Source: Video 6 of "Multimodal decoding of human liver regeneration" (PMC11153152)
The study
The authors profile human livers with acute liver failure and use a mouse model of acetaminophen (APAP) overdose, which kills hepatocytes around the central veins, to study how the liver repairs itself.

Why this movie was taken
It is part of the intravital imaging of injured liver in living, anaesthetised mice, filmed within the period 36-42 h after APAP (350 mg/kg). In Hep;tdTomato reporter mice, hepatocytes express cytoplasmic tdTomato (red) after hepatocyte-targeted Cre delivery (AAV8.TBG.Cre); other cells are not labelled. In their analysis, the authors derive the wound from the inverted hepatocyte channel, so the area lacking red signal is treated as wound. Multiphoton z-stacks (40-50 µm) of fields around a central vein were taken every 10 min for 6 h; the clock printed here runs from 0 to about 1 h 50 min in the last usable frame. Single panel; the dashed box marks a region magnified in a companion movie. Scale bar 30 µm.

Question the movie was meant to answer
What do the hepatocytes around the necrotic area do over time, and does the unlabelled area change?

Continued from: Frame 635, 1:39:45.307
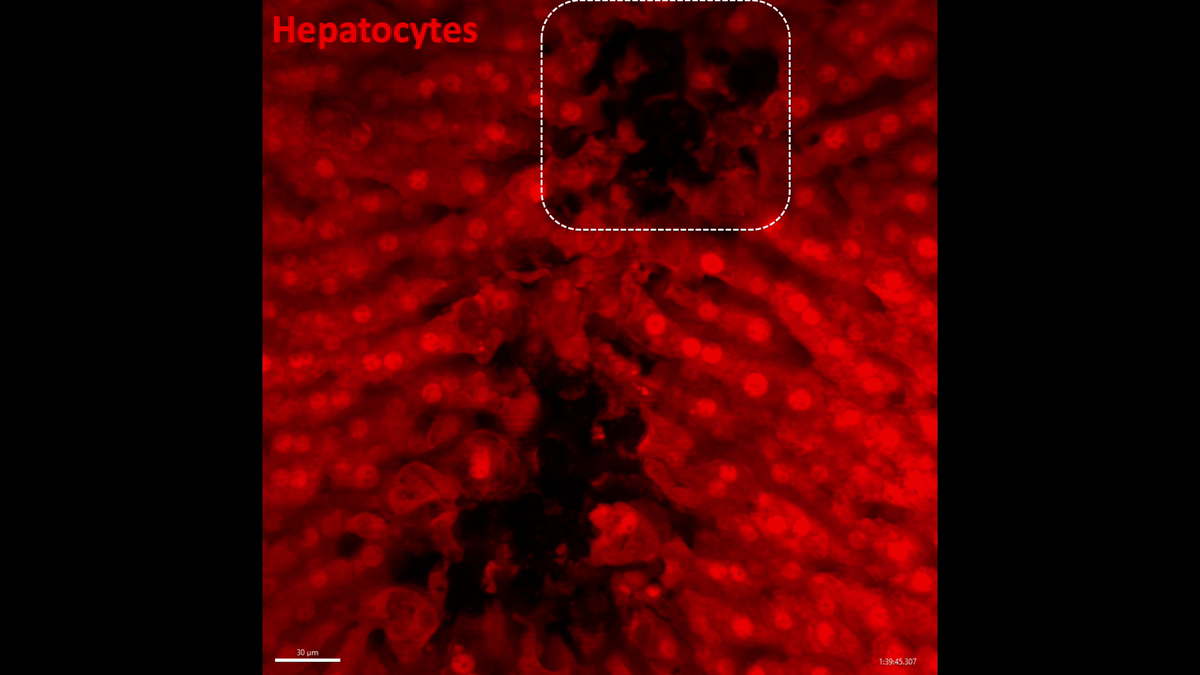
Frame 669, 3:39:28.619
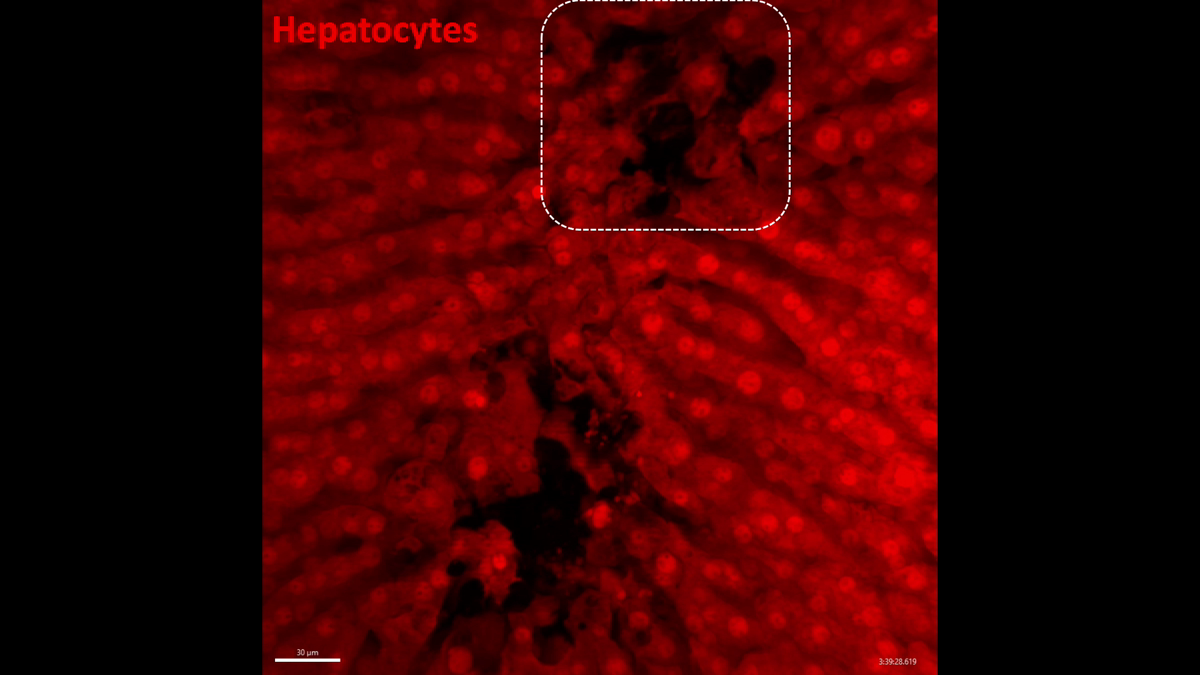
Border hepatocytes on the left of the lower gap join into a sheet by about 2 h, more by filling the space between them than by pushing the front forward; this is still the seventh replay. The bulge's tip and the wound-facing edge of the bright-nucleus cell already lie close to the final sheet margin before they join, so there is little frontal advance. The stable pinhole lies where the two cells met and is no longer evident by about 3 h 20 min. That makes an unsealed contact more likely than a vacuole, perhaps closed as cell junctions re-formed, although focal drift could also hide it.

The strand crossing the gap appears to add new cover. By 3 h 30 min it is thicker, and dim labelled cytoplasm also lines the core's right side. Much of that right-hand cytoplasm appears in one step at about 3 h 20 min, when the upper gap fills and nuclei change too, so it may lie at another depth rather than mark a new advance. The core itself stays open, and no division is visible.

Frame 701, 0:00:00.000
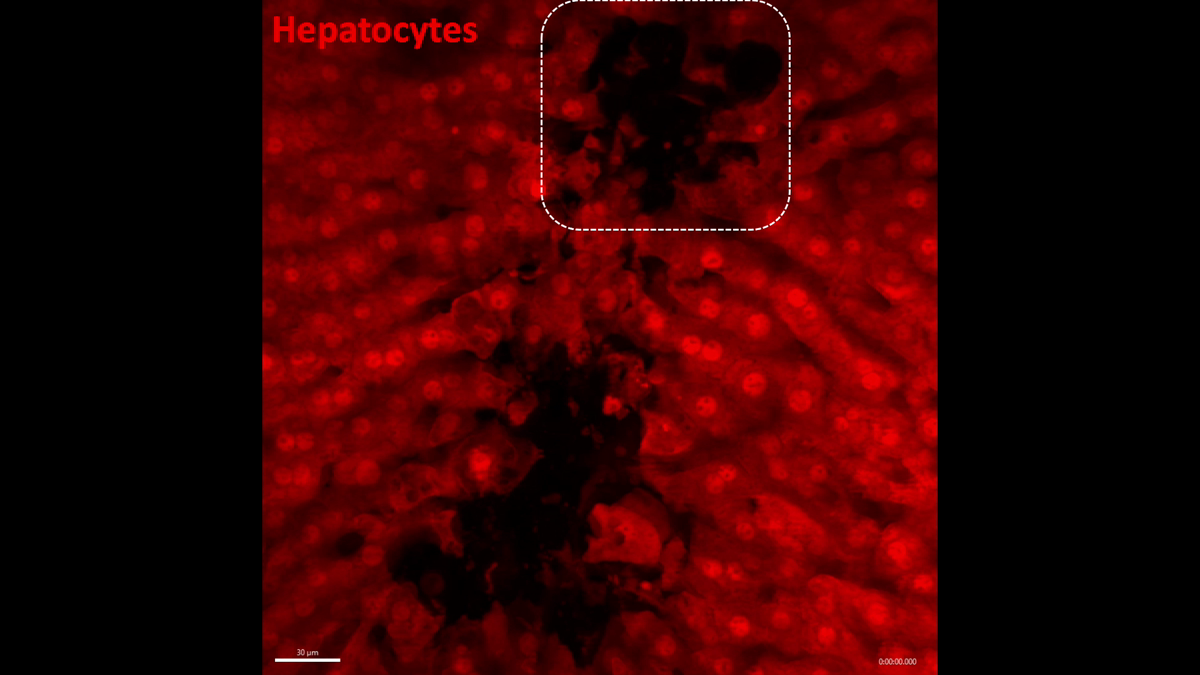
Border hepatocytes largely hold the partly closed wound, with both unlabelled areas shrinking a little until about 4 h 30 min and then staying level. The clock's return to zero marks the end of the seventh replay, not a reopening. The left-hand sheet keeps its edge and the bridge to the opposite border stays intact, so the contact is stable for at least this long, while the core of the lower gap remains open and no division is visible.

In the small upper pocket, bright particles change shape and place at almost every time point, and none clearly accumulates or disappears for good. Unlabelled phagocytes may be carrying debris about, damaged cells may be shedding it, or it may be moving through focus. The larger bright spots above the pocket from about 4 h 20 min are nuclei of hepatocytes there, so they should not be counted as debris. The right-hand remnant, which elongates and then splits by 4 h 49 min, remains the clearer breakdown event.

At the core's lower right, a bright, peaked hepatocyte edge becomes distinct by about 4 h and then holds. It could be a late protrusion, but nuclei appearing nearby make focal drift equally plausible.

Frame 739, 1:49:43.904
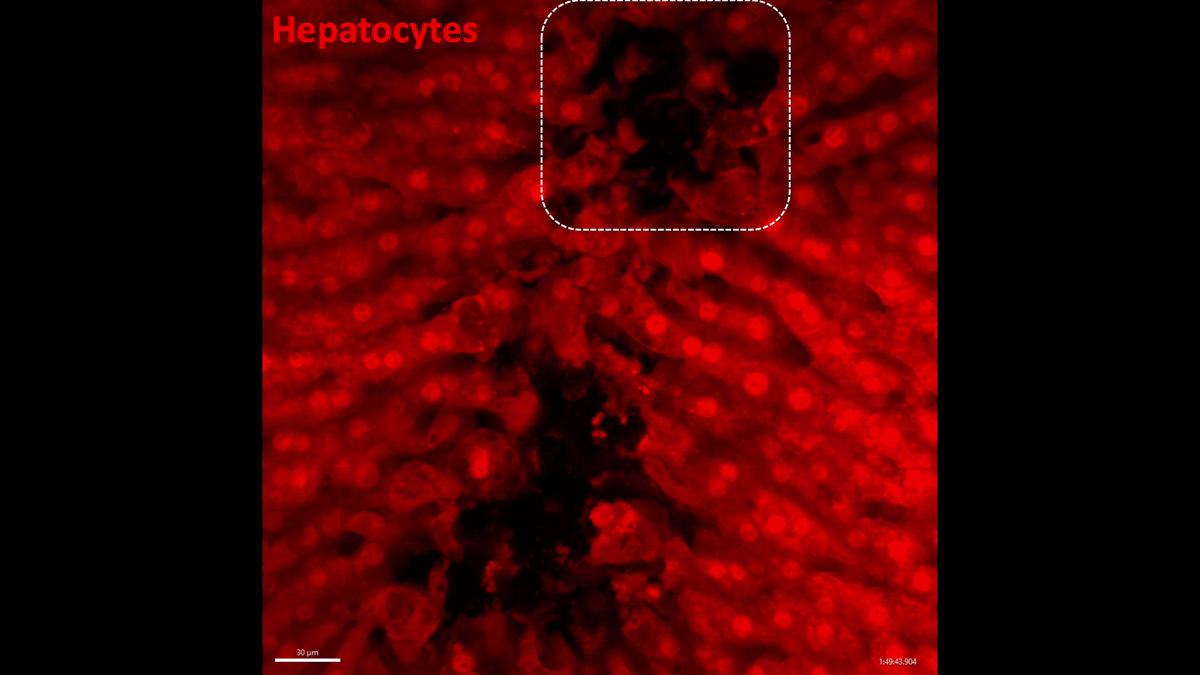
The left border of the lower gap fills locally as the upper bulge grows beside a cell that keeps its place; this is an eighth replay, so it refines the sequence without adding a repeat. The bulge swells steadily, most clearly from about 1 h. The bright-nucleus cell below keeps a pointed, wound-facing tip until about 1 h 20 min. By 1 h 40 min its body looks rounded, with a separate small bar of labelled cytoplasm still standing where the tip was. The tip has therefore not clearly pulled back: the section may now pass through the cell's neck, so that body and tip look detached. Its nucleus stays put, and the foamy neighbour also looks rounder as nuclei change texture, which points the same way.

The cleft beside the bridge's tongue is present through much of this interval and runs along the adjoining hepatocyte plate, as sinusoids elsewhere do, so it is probably a sinusoid rather than hepatocytes separating. The bulge's gradual growth remains the firmer sign of spreading, with no visible division, although labelled edges elsewhere brighten over the same period and focus may contribute.

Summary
Surviving hepatocytes around the necrotic zone appear partly to refill two gaps left by APAP-killed cells, while damaged material breaks down beside them. The recording covers about 5 h 19 min and is then replayed unchanged many times. Early on the wound is open, border cells are ragged or vacuolated, and little closes for 50 min. From about 1 h a labelled bulge on the left of the lower gap swells, and the bridge's frayed edge firms into a blunt tongue. By about 2 h the left-hand hepatocytes form a sheet, and a strand reaches the opposite border; it later thickens and contains nuclei. The ragged hepatocyte appears at the lower-left border from about 2 h. The sheet's edge then holds, but both unlabelled areas go on shrinking until about 4 h 30 min; both cores stay open. The large jutting cell fades gradually, the right-hand remnant splits by 4 h 49 min, and a hepatocyte in a distant plate abruptly loses its label between 3 h 40 min and 3 h 50 min. No division is visible.

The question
Partly answered. The unlabelled area falls by about two thirds in both gaps (about 64% and 68%), with the largest fall between 1 h 50 min and 2 h 10 min. How much of that is cell movement is uncertain. The two gaps shrink in the same ten-minute steps and briefly widen together (near 2 h 20 min, 3 h 40 min and 5 h), while nuclei in distant plates are gradually replaced by others. Shifts of the focal plane therefore contribute, perhaps substantially. The field also dims by about a sixth near 2 h 45 min, so fading then is not evidence of cell loss. The left-hand bulge, which grows before the largest step, and the sheet's stable edge are the better evidence of local spreading. Loss of dark area is not complete repair, because unlabelled cells, debris and vessel lumens look alike. Replays add no replication.

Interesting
A hepatocyte far from the wound seems to die on camera. Its cytoplasm draws into bright strands over about two hours, then its signal drops to less than half that of its neighbours within ten minutes, leaving a hepatocyte-sized space, while nearby nuclei stay put. Sudden membrane rupture fits; a phagocyte removing it is possible. Confidence is fairly high for the loss, moderate for the cause; a membrane-integrity dye with labelled phagocytes would test it.

The lower gap fills asymmetrically: the left border forms a sheet while the right lags beside debris. The ragged hepatocyte that joins on the left keeps its nucleus within about 2 µm once visible, so it may have come into focus rather than crawled in. Confidence is moderate for the asymmetry, low for the cause; full z-stacks with sparse multicolour labelling, actin and death reporters would help.

The right-hand remnant elongates, then splits and shifts about 5 µm, while its surroundings hardly change. An unlabelled phagocyte may be pulling it apart, as neutrophils and macrophages are known to take up debris in APAP-injured liver (PMC11696981), or it may disintegrate alone. Confidence is fairly high for fragmentation, low for the mechanism; imaging labelled macrophages and neutrophils alongside tdTomato would distinguish these.

